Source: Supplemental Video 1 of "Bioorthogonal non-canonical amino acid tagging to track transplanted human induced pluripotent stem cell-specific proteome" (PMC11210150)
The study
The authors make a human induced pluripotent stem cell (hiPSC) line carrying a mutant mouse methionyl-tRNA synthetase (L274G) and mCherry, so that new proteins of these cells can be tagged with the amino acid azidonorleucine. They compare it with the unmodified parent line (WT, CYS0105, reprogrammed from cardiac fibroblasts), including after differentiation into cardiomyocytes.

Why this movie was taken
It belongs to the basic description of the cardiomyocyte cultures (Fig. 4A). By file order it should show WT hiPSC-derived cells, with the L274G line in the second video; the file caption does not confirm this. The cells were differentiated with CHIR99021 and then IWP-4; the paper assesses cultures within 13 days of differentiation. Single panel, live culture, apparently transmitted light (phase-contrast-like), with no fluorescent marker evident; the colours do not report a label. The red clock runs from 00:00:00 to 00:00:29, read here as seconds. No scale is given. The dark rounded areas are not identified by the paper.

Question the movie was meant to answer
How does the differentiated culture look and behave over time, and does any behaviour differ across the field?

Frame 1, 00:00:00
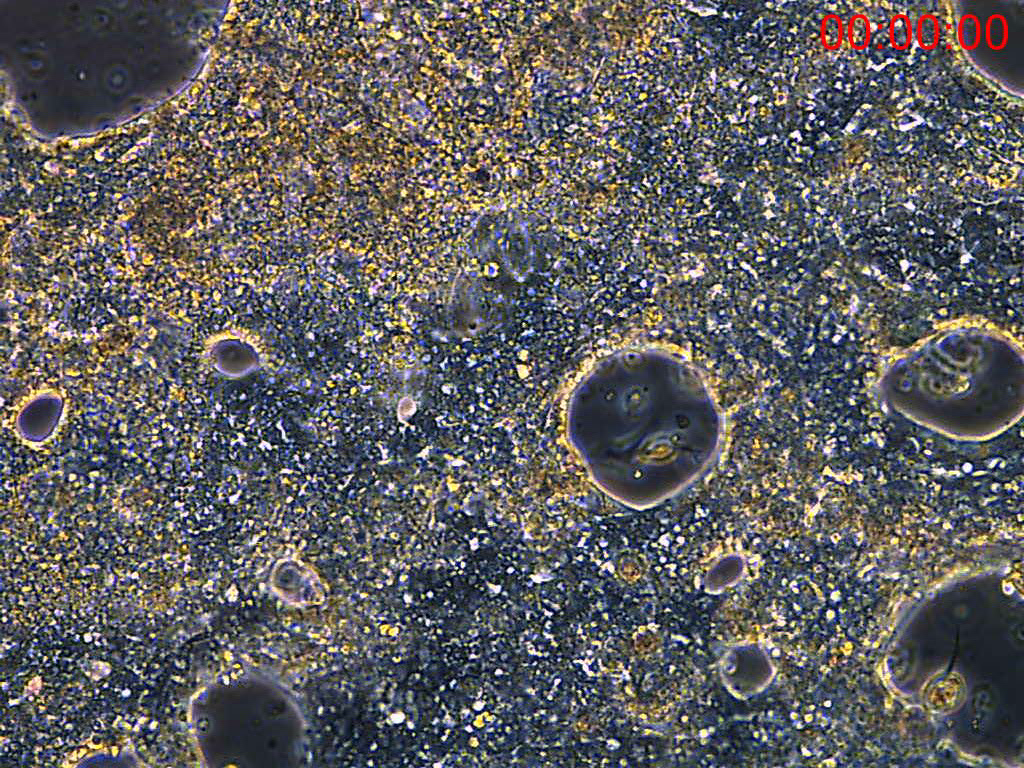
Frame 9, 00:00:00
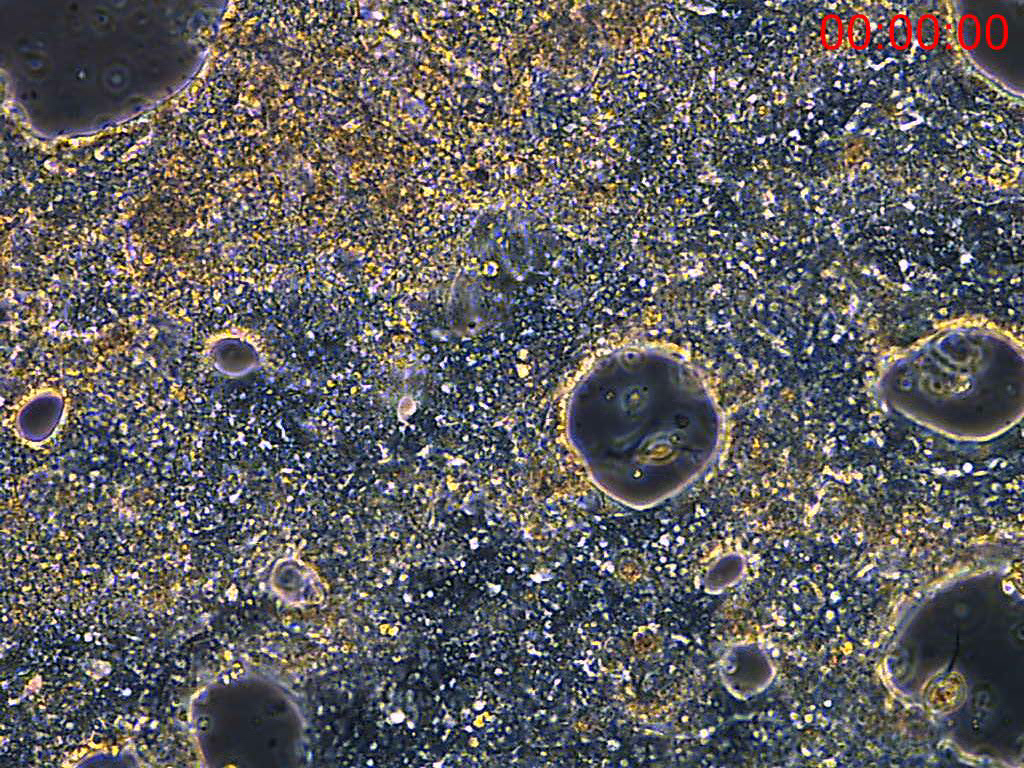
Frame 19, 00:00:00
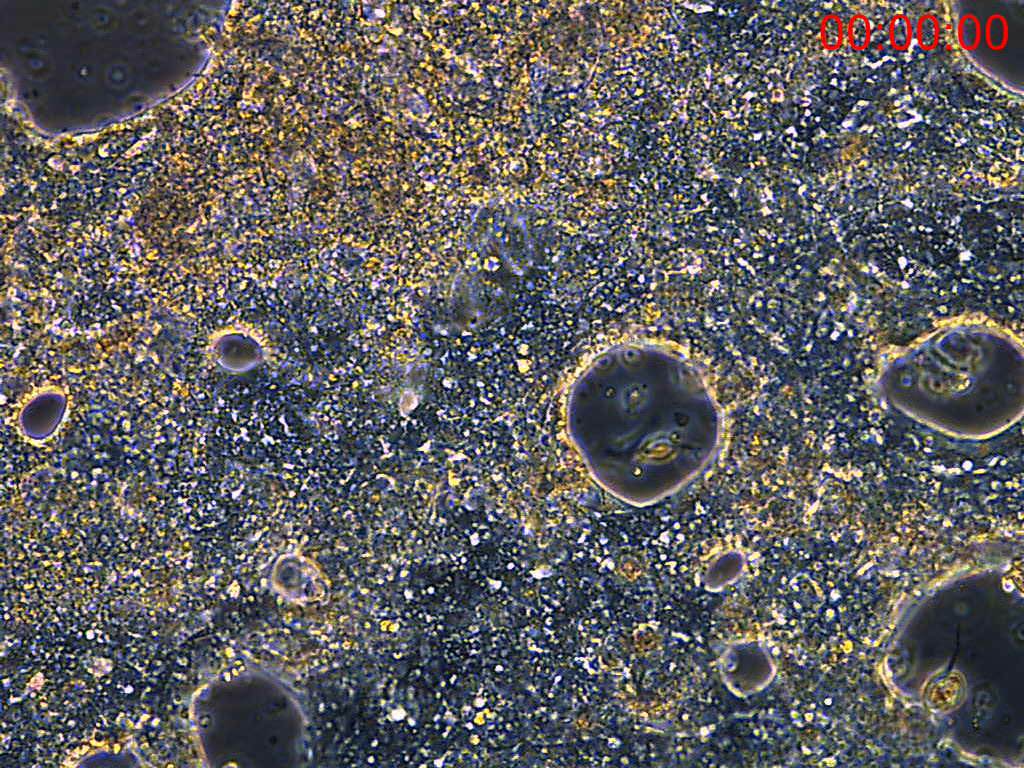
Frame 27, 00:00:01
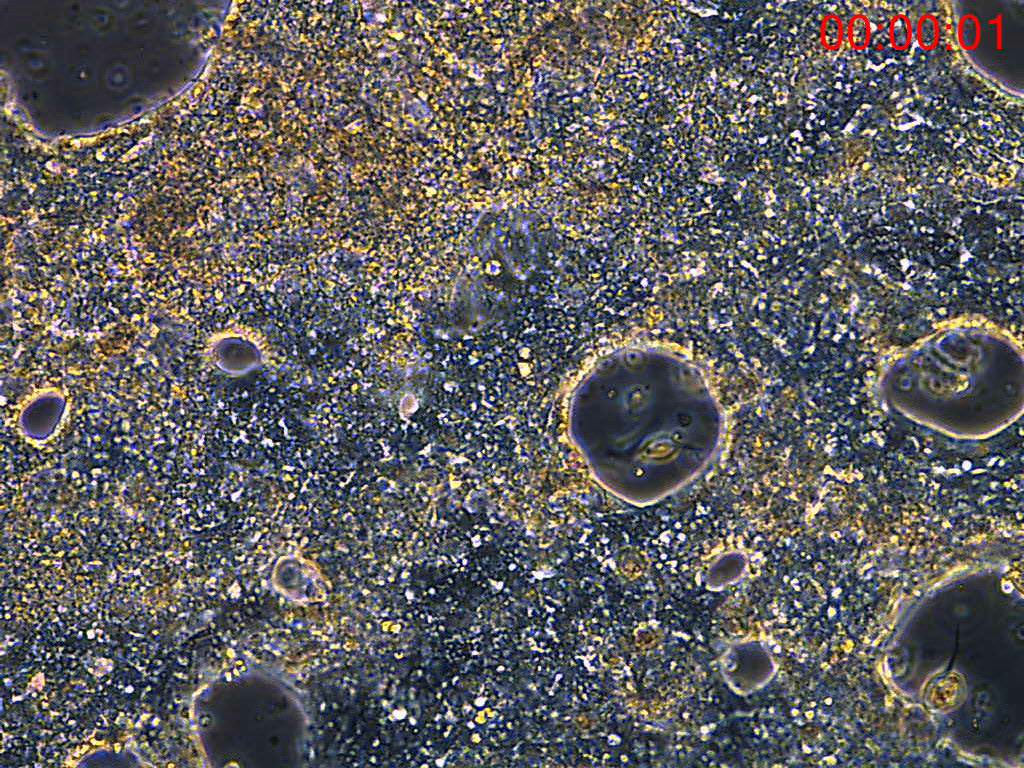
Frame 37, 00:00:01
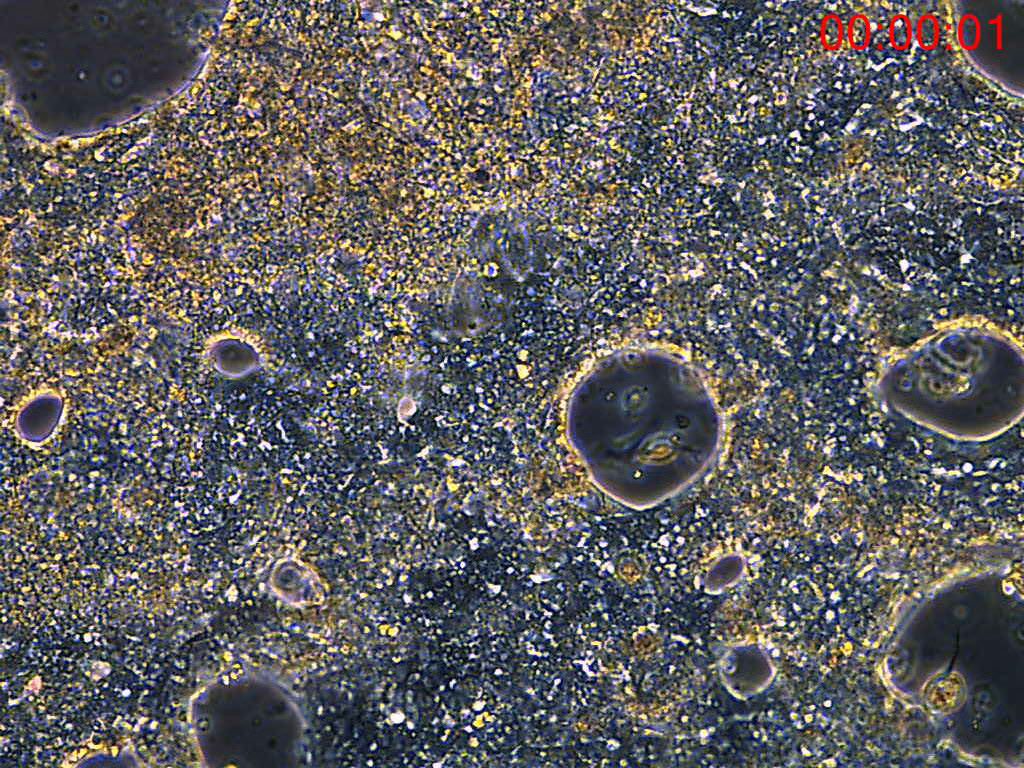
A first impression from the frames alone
A delay of about 0.3 s crosses the field in the same order on every beat, while left and right stay nearly in step. Seen and measured in the notes: peak and return reach the upper edge first and the lower edge last, with much less delay sideways. Established: electrical spread in stem cell-derived monolayers is usually fast enough to cross a millimetre-scale field in much less time. Inference: conduction may be slow around the gaps, mechanical pull may lag in a soft attached sheet, or stretch may help trigger the lower cells. The constant direction suggests entry from beyond the upper edge, but motion cannot locate a pacemaker.

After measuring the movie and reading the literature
Slow contraction wave crosses beating stem-cell heart sheet
In one dish of beating heart muscle cells made from human stem cells, all 19 filmed beats entered from the upper edge and took about a quarter of a second to sweep down the view, with most tissue briefly stretched before it shortened.

What is missing comes first: there is no voltage, calcium, drug block or scale here, so why the contraction spreads, and how fast in millimetres, is untested.

What is seen is clear. Each beat of this stem-cell-derived heart muscle sheet arrives from above. Over 19 beats (period 1.52 s), upward movement peaks 271 +/- 23 ms later at the bottom than at the top, with left and right 14 ms apart. The first reader's delay is confirmed on every beat.

The reader proposed that simultaneous onset would refute it. Onset is delayed, but less: 114 ms at 10% and 174 ms at 20% of the excursion, with a left-right difference of 70-95 ms. Movement, however, is a poor clock in a joined sheet, because resting cells are dragged by contracting neighbours. Local stretch and shortening are better. Peak stretch, half shortening and maximum shortening are delayed by 282, 263 and 252 ms. The top third precedes the middle, and the middle the bottom, on 19 of 19 beats. Bottom tissue shortens beyond its resting state at 192 of 213 sites, which a passively towed sheet does not do in a simple model. Stretch before shortening is found at 582 of 697 sites.

Some measurements do not fit neatly. Horizontal strain is poorly ordered, and its stretch peak even runs the other way. Maximum-speed timing is noisy. The model underestimates the return delay and cannot separate conduction from a gradient in contraction latency.

The delay spans about six native frames and differs by feature, so camera readout is not the cause. In the second movie (L274G line), the order runs left to right on 11 of 11 beats, and local shortening follows it. That is one more field, not a control.

Of the reader's explanations, pull through the sheet probably shapes the early movement. Slowing around gaps was tested locally and went against it: sites beside gaps shorten slightly earlier, by about 20 ms. Stretch-triggering remains open but unnecessary. Ordinary slow conduction is the best inference, about 0.75.

The paper uses the video only to show beating cells. Propagating contraction in such sheets is known (PMC7511828), as are a 1.4 cm/s travelling wave (PMC13628578) and strain mapping from plain video (PMC6895104). What is left is a clean example, and a caution: in these two fields' kind of coupled sheet, strain times activation better than displacement.

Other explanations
1) Passive drag from an upper region alone: about 0.03. For: very damped passive sheets in the model do give displacement delays (301-640 ms at tau 1 s), and early displacement onset is compressed as pull predicts. Against: the passive model never shortens; 192/213 bottom sites do, on 19/19 beats at band level.
2) Near-simultaneous excitation with a spatial gradient of contraction latency: about 0.1. For: PMC7511828 found contraction order not always matching electrical order; nothing here measures excitation. Against (indirect): smooth front in both fields, in different directions.
3) Stretch helps trigger the next cells: about 0.05. Stretch precedes shortening at 582/697 sites, but 115 lack it, and any travelling contraction stretches tissue ahead. Not testable here.
4) Slowing around gaps (first reader's suggestion): tested locally and came out against. Relative to a smooth front, sites within 40 px of six detected large gaps shorten slightly EARLIER (median -20 ms, n=84) than distant sites (+3 ms, n=340); correlation of residual with distance 0.13. Strain near edges is less reliable, and field-wide slowing by gaps is not excluded.
5) Camera or stage artefact as main cause: <0.02.

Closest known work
Nearest: PMC7511828 (opened): phase-contrast motion vectors plus electrodes in hiPSC-CM sheets; excitation spreads one way across the sheet, paced contraction and relaxation waves spread from the stimulated site, at 0.19-0.23 m/s; spontaneous contraction began at several sites and did not always match electrical order; passive stretch suggested. Same: propagating contraction in hiPSC-CM sheets seen without dye. Differs: 44-70-day sheets, electrical record, known scale.
PMC13628578 (opened): hiPSC-CM chips, some near-synchronous (>10 cm/s), one with a travelling electrical wave at 1.4 cm/s. Same: slow wave; differs: voltage dye.
PMC6895104 (opened): displacement, strain and propagation maps from plain video of spontaneously beating cardiomyocytes. Same approach.
PMC9299844 (opened): weaker cells stretched by stronger neighbours on rigid plastic or glass, with variable start times. Same: stretch by neighbours; differs: attributed to heterogeneity.
PMC9950567 (opened): 10.3-10.7 cm/s at day 30 in cardiac-fibroblast-derived hiPSC-CMs. PMC6610482 (opened): cites about 20 cm/s and slowing by fibroblasts.
Left as new: only the numbers for these two fields, and that displacement onset understates the delay of local shortening here.

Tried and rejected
Displacement onset as activation time: rejected, contaminated by pull from neighbours; local strain used. Horizontal strain as an independent clock: too noisy, peak-stretch order even reversed. Gap-slowing: no local delay at gaps, slightly earlier instead. Passive drag: cannot give the shortening counted in a check. Rolling shutter and stage shake: rejected on size, feature dependence, strain and a different direction in the second movie. First hole-tracking run failed on a library argument, redone in a check. Synchronous-sheet model: no pre-stretch and not the measured delays, but latency gradients were not separately excluded. Physical speed: not claimed, no scale; at an assumed 0.5-2 um/px it would be about 0.13-0.5 cm/s. Embryonic mechanical-relay searches gave no direct match in their results.

